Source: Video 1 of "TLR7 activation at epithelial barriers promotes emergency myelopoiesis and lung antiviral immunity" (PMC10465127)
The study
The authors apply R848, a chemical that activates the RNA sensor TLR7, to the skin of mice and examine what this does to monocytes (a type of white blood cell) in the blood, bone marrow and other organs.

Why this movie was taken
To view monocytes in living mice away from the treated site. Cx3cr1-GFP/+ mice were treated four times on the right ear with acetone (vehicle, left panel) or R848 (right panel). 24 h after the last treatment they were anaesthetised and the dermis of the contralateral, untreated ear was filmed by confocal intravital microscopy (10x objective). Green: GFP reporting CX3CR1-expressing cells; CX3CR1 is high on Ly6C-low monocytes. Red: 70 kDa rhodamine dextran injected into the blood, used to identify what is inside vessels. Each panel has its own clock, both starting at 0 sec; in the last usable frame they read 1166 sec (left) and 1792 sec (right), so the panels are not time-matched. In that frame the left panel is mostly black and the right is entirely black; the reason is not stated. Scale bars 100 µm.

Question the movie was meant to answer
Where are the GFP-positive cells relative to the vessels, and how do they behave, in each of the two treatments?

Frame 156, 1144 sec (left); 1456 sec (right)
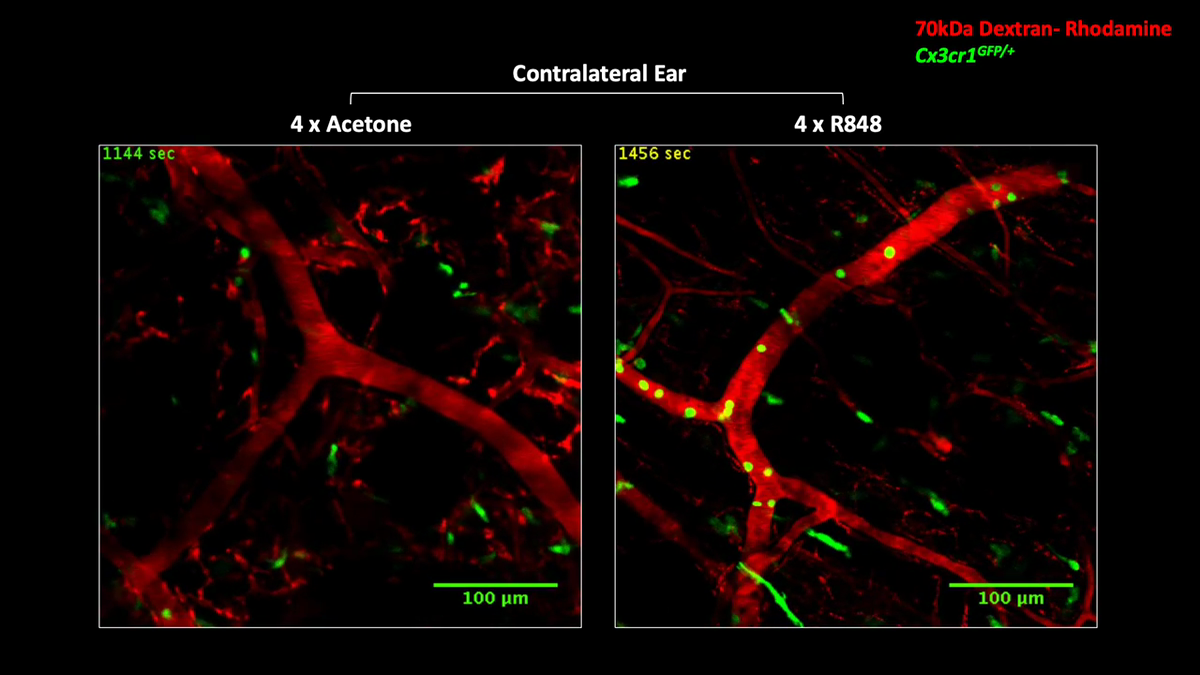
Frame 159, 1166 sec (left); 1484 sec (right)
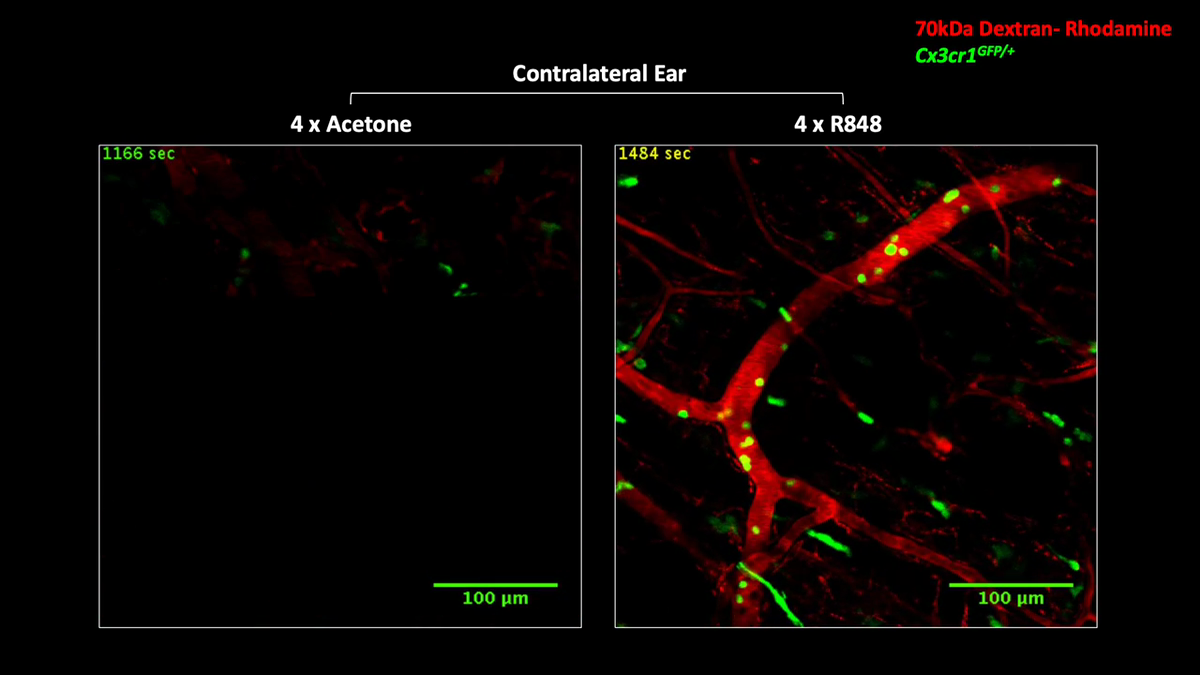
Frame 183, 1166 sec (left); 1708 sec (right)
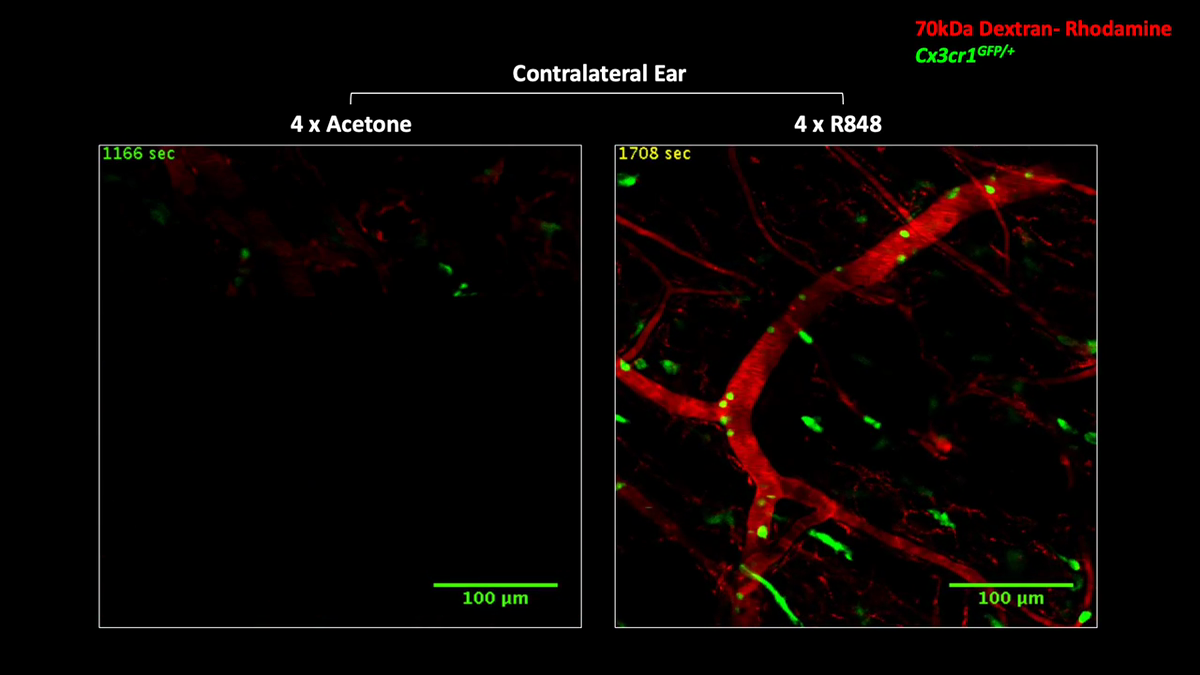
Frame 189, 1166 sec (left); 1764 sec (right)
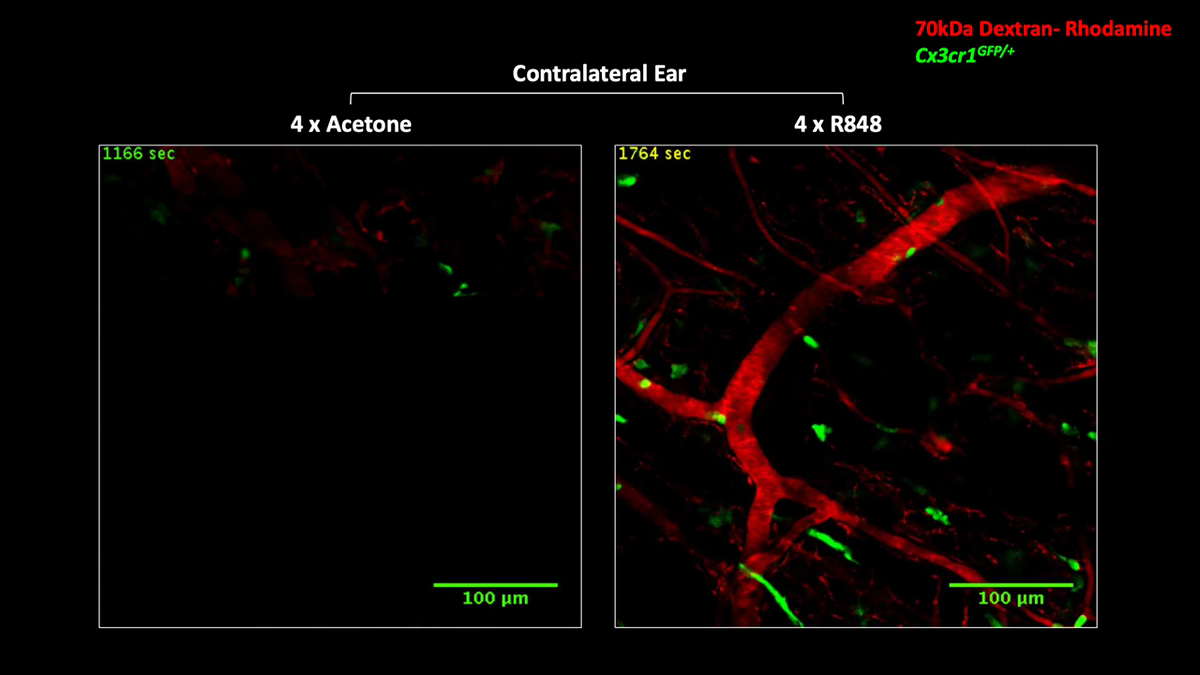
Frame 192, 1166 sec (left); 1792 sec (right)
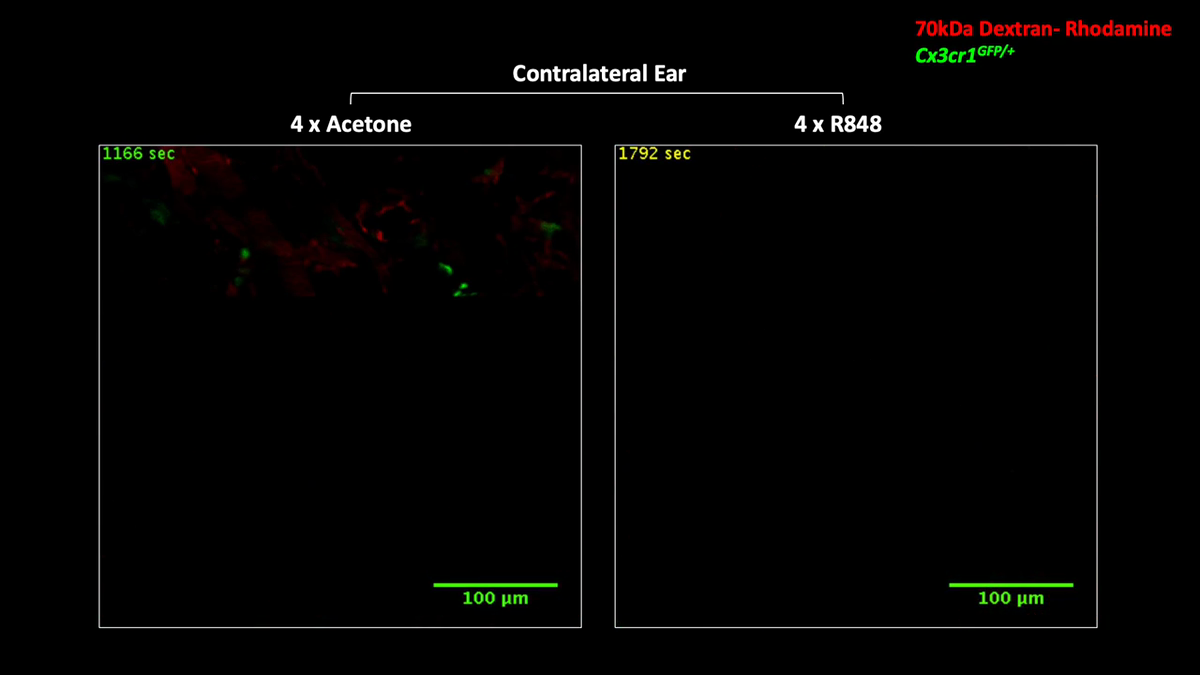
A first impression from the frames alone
A GFP-positive cell appears along a capillary, leaves the dextran-marked line and spreads in the dermis: a candidate exit. Seen: at about 1428-1512 sec, GFP-positive cells lie along the capillary limb just above its junction with the side branch. By 1568 sec one is stretched out beside the fixed round cell. At 1624-1764 sec an irregular cell lies progressively farther into dextran-free dermis, roughly 40-45 µm from its first position (about 9 µm/min by eye). The notes say no cell was clearly seen to exit and do not discuss this one. Inference: a monocyte may have left the vessel and changed from compact to irregular, as extravasated cells do. It could equally be a perivascular macrophage or dendritic cell that was never inside, or a different cell entering focus.

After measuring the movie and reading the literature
Apparent vessel exit is a tissue cell crossing
The one green cell that seems to leave a capillary was already outside it when first seen: it crawled into view from the picture's edge, passed across the vessel at a steep angle, and carried on through the skin.

The first reader asked whether a GFP-positive cell leaves a capillary of the R848-treated mouse and spreads in the dermis. The decisive tests, original z-slices and an endothelial or blood-pulse label, are not available. What the 2D movie shows concerns one cell, and it speaks against an exit: the movement is real but begins in the wrong place.

The cell first shows at frame 142 (1316 s), earlier than the reader noted, as a sliver against the left border of the picture, on the far side of the capillary. At its first 4 of 4 time points none of its pixels lie on the vessel, and at the next three at most 5% do. A thin process then reaches across, the body follows and narrows, and by frame 174 the cell is on the other side. It becomes irregular and ends 47 µm from its frame-156 position, at about 9 µm/min; it is present at 18 of 18 time points with negligible drift.

GFP lies on the capillary axis at 4 of 64 time points, all at the crossing, whereas the neighbouring branch shows cells at 25 of 64 at the same threshold. No cell was seen travelling along this capillary beforehand, although a fast or dim one could slip between 28-s images. The other cell 'along the limb' is a separate crescent-shaped cell that stays beside the vessel.

The field also holds a decoy. A second green cell seems to pull out of the main vessel late in the movie. Linked at 64 of 64 time points, it began in open dermis, walked to the vessel wall, stayed for many minutes, and walked away. One such cell is enough to show that seeing a cell leave a vessel here is not evidence of extravasation.

Against this reading: the cell's GFP halves at the crossing, one of four dextran ratios is low (0.82), and that test cannot separate luminal from overlying cells anyway. Cell type, path above or below the vessel, and origin before entering the field are untested; the cell could have come from blood earlier.

The paper uses this movie for intravascular cells, counted in Figure 7-figure supplement 1A; in the passages and figures opened I found no dermal-cell motion or ear exit. Leukocytes crawling through ear dermis are already described (PMC3581585). More tracks moved in the R848 field than the acetone field (10 of 45 versus 2 of 30), but p = 0.11 with non-independent tracks from one mouse each. I score the finding low.

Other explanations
1. Exit from this capillary during the movie: ~2%. For: GFP/dextran overlap at 4 time points. Against: outside first on the opposite side; no luminal GFP along the axis earlier. A fast or dim passage is not excluded by 28-s sampling, but would not explain the cell's position before crossing.
2. It had left another vessel, out of field or depth, shortly before: ~5%; untested.
3. A different cell coming into focus: ~1%. Position and GFP continuous at 18 of 18 time points, though GFP halves at the crossing.
4. Passage in and out through the lumen: <1%; not directly testable in 2D.
5. Drift or splice: excluded for this motion; drift ≤0.2 px, only whole repeated frames between updates.
A blood origin on an earlier day is compatible with the favoured explanation.

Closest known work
Nearest: PMC3581585 (opened passages): live mouse ear dermis; dermal dendritic cells patrol the interstitial space, and transfused leukocytes extravasate. Same: leukocytes crawling through ear dermis. Differs: surgically exposed, antibody-stained; most CD45+ cells in untreated tissue were immotile and dermal dendritic cells moved after anaphylatoxin. Left as new: only that one GFP+ cell does this in an R848-treated mouse's other ear, which adds little.
PMC5742122 (opened passages): review; non-classical monocytes mostly stay intravascular, R848 increases patrolling, basal dermal patrolling 17 µm/min along vessels; CX3CR1-GFP marks several lineages.
PMC7662115 (opened passages): CX3CR1-GFP monocyte extravasation filmed in CCL2-stimulated cremaster, a genuine exit assay.
PMC7067862 (abstract only): CX3CR1+ macrophages on gut vessels.
Carlin et al. 2013, the protocol source, was not read.

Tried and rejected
Exit from the capillary (outside first, steep crossing). Dextran displacement as a test of luminal position (uninformative, one value of four low). The more striking 'exit' at the main vessel wall, frames 137-189 (the cell came from the dermis; 64 of 64 links; the first automatic tracker had split it into fragments). R848-versus-acetone tissue motility (p = 0.11, one mouse each, fragmented tracks).

